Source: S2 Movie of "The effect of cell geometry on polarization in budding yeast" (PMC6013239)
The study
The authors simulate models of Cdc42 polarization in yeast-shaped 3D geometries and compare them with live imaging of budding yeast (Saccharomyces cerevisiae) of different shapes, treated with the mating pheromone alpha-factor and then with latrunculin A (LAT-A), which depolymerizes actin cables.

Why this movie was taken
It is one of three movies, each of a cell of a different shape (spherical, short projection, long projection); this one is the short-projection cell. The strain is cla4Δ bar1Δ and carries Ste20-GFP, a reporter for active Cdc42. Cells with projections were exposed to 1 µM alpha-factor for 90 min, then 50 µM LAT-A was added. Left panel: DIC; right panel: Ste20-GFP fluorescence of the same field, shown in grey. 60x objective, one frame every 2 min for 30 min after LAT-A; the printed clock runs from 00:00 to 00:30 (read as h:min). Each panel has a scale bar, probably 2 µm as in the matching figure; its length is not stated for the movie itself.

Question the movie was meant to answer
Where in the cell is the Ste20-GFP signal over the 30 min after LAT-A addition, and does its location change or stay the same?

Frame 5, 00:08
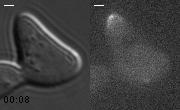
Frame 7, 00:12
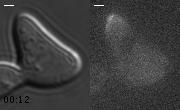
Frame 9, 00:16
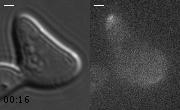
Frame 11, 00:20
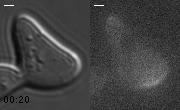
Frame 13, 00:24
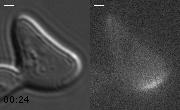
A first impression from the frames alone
A one-frame flicker at 00:08 lies close to where the rear cap finally settles. A small brightening stands on the rear margin at 00:08 and is gone at 00:10. Allowing for the slow shift of the rear wall, it lies near the centre of the cap at 00:28-00:30, perhaps closer to that place than to the first lasting arc at 00:16. This would fit a membrane site prepared several minutes before the switch, such as a cortical landmark or an aborted cluster. Transient clusters are known in latrunculin-treated yeast. The link to the later cap is inference from one frame.

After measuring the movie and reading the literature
Brief rear spot precedes a yeast polarity switch
In the one actin-depleted yeast cell filmed while its polarity marker switched ends, a small spot lit up on the rear wall in a single frame six minutes before the lasting patch began about 2 µm away, and that patch later crept to within about half a micrometre of it; one event cannot show that the spot prepared the site.

When actin is removed from this short-projection cell, Ste20-GFP leaves the tip and builds a cap at the rear. The first reader saw a spot on the rear margin at 00:08 and suggested a site prepared in advance. That idea needs many switching cells, a landmark marker and faster imaging, none of which exist here: this is one event in one cell.

The spot itself is real. It stands 6.7 robust SD above the other pre-switch frames, where the next maximum is 4.2, and 7.5 SD above its two neighbours in time. Synthetic spots of that size return a median of 6.3 SD. It lasts one frame: 76.5, 97.7, 77.7. Some measurements blur it: the surrounding rear rises slightly at the same frame and stays a little up, and the spot is about one compression block wide, though it crosses a block edge vertically.

Its place is as described. Along the rim it sits at 132.7 px, the first arc at 121.6 px (already at 00:14) and the cap at 130.7 px at 00:30; registration with rotation agrees. The spot is thus about half a micrometre from the last cap centre and about 2 µm from where the cap was born.

That does not favour a prepared seed, which should be where the cap starts. Instead the cap crept toward the spot and was still moving when the movie ended. A random rear place would lie this close in 5-10% of cases, and nearer the final cap than the first arc in 42%. A second, weaker candidate in frame 2 lies 24 px from the final centre. The tip did not dim with the spot.

The simplest reading is an abortive cluster with no proven tie to the later cap. Latrunculin-treated yeast are known to assemble, lose and relocate clusters (PMC4728132; PMC3730058), and mating cells show fluctuating ones (PMC6818790). A passing punctum remains possible, and flickers half as bright would mostly be missed.

Neither companion movie (0 of 2) shows a comparable spot in the searched area, but neither cell switches to the rear. The source paper compares only 0 and 30 minutes and does not mention or show the spot.

Verdict: observation confirmed; aborted cluster plausible and ordinary; prepared site not established. What is new is one instance with a measured position.

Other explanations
Exclusive shares: cluster of any kind 65%, punctum 25%, artefact 5%, other 5%.
1) Primed site or landmark (8%, inside the 65%). For: 0.4-0.6 µm coincidence (5-8% by chance). Against: the cap was born about 2 µm away and reached the place only after 16 min; a seed predicts birth at the site. No landmark imaged.
2) Shape favours that face for both (15%, inside the 65%). For: slow creep of the cap. Against: simulated caps move only partway down the projection toward the neck, not to the far rear.
3) Vesicle, endosome or aggregate passing the rim (25%). For: compact, single frame, single plane. Against: no equally bright interior punctum in frames 2-7; DIC at the site shows no step at frame 5 (40.9, 44.6, 45.9 in frames 4-6).
4) Noise or compression (5%). For: width close to one block column. Against: 6.7-7.5 SD, rows cross a block edge.

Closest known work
Nearest: PMC4728132 (Wu et al. 2015, passages opened). It states that in latrunculin polarity clusters serially assemble and disassemble, sometimes relocating, and that early clusters can vanish with no other cluster present. Left as new: only an instance in a pheromone-shaped cla4Δ cell that still has its tip cap, with a measured distance to the later cap.
PMC3730058 (passages opened): in latA the Gic2PBD signal nearly disappears and reappears outside the septin cap, often adjacent; differs in cell-cycle context and septin mechanism.
PMC6818790 (passages opened): mating clusters fluctuate in place and number at 2-min sampling, and a patch at the correct site may leave and return; no latrunculin in the passages read.
PMC9027094 (review, passages opened): clusters appear, move and disappear during the indecisive period.
PMC5536948 (passages opened): transient optogenetic Cdc24 recruitment can induce self-sustaining accumulation; relevant to priming, not to spontaneous flickers.
PMC10569529, PMC8315557 (abstract openings only): models of cluster assembly and disassembly.

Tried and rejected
Noise: rejected. Drift or rotation creating the coincidence: rejected; three registrations agree within about 2 px. Frame-wide brightness jump: interior and background ordinary at frame 5. Tip dip at the flicker: not seen. Other candidate events before the switch: frame 2 at rim 107, 4.2 SD, 24 px from the final centre; frame 7 at 126 and 115, 3.5 SD, 5 and 16 px away. These are weaker, but the first counts mildly against a special place. Strong S1 events were the cap edge and a neighbouring cell; S3 outliers vanished with a tighter mask.

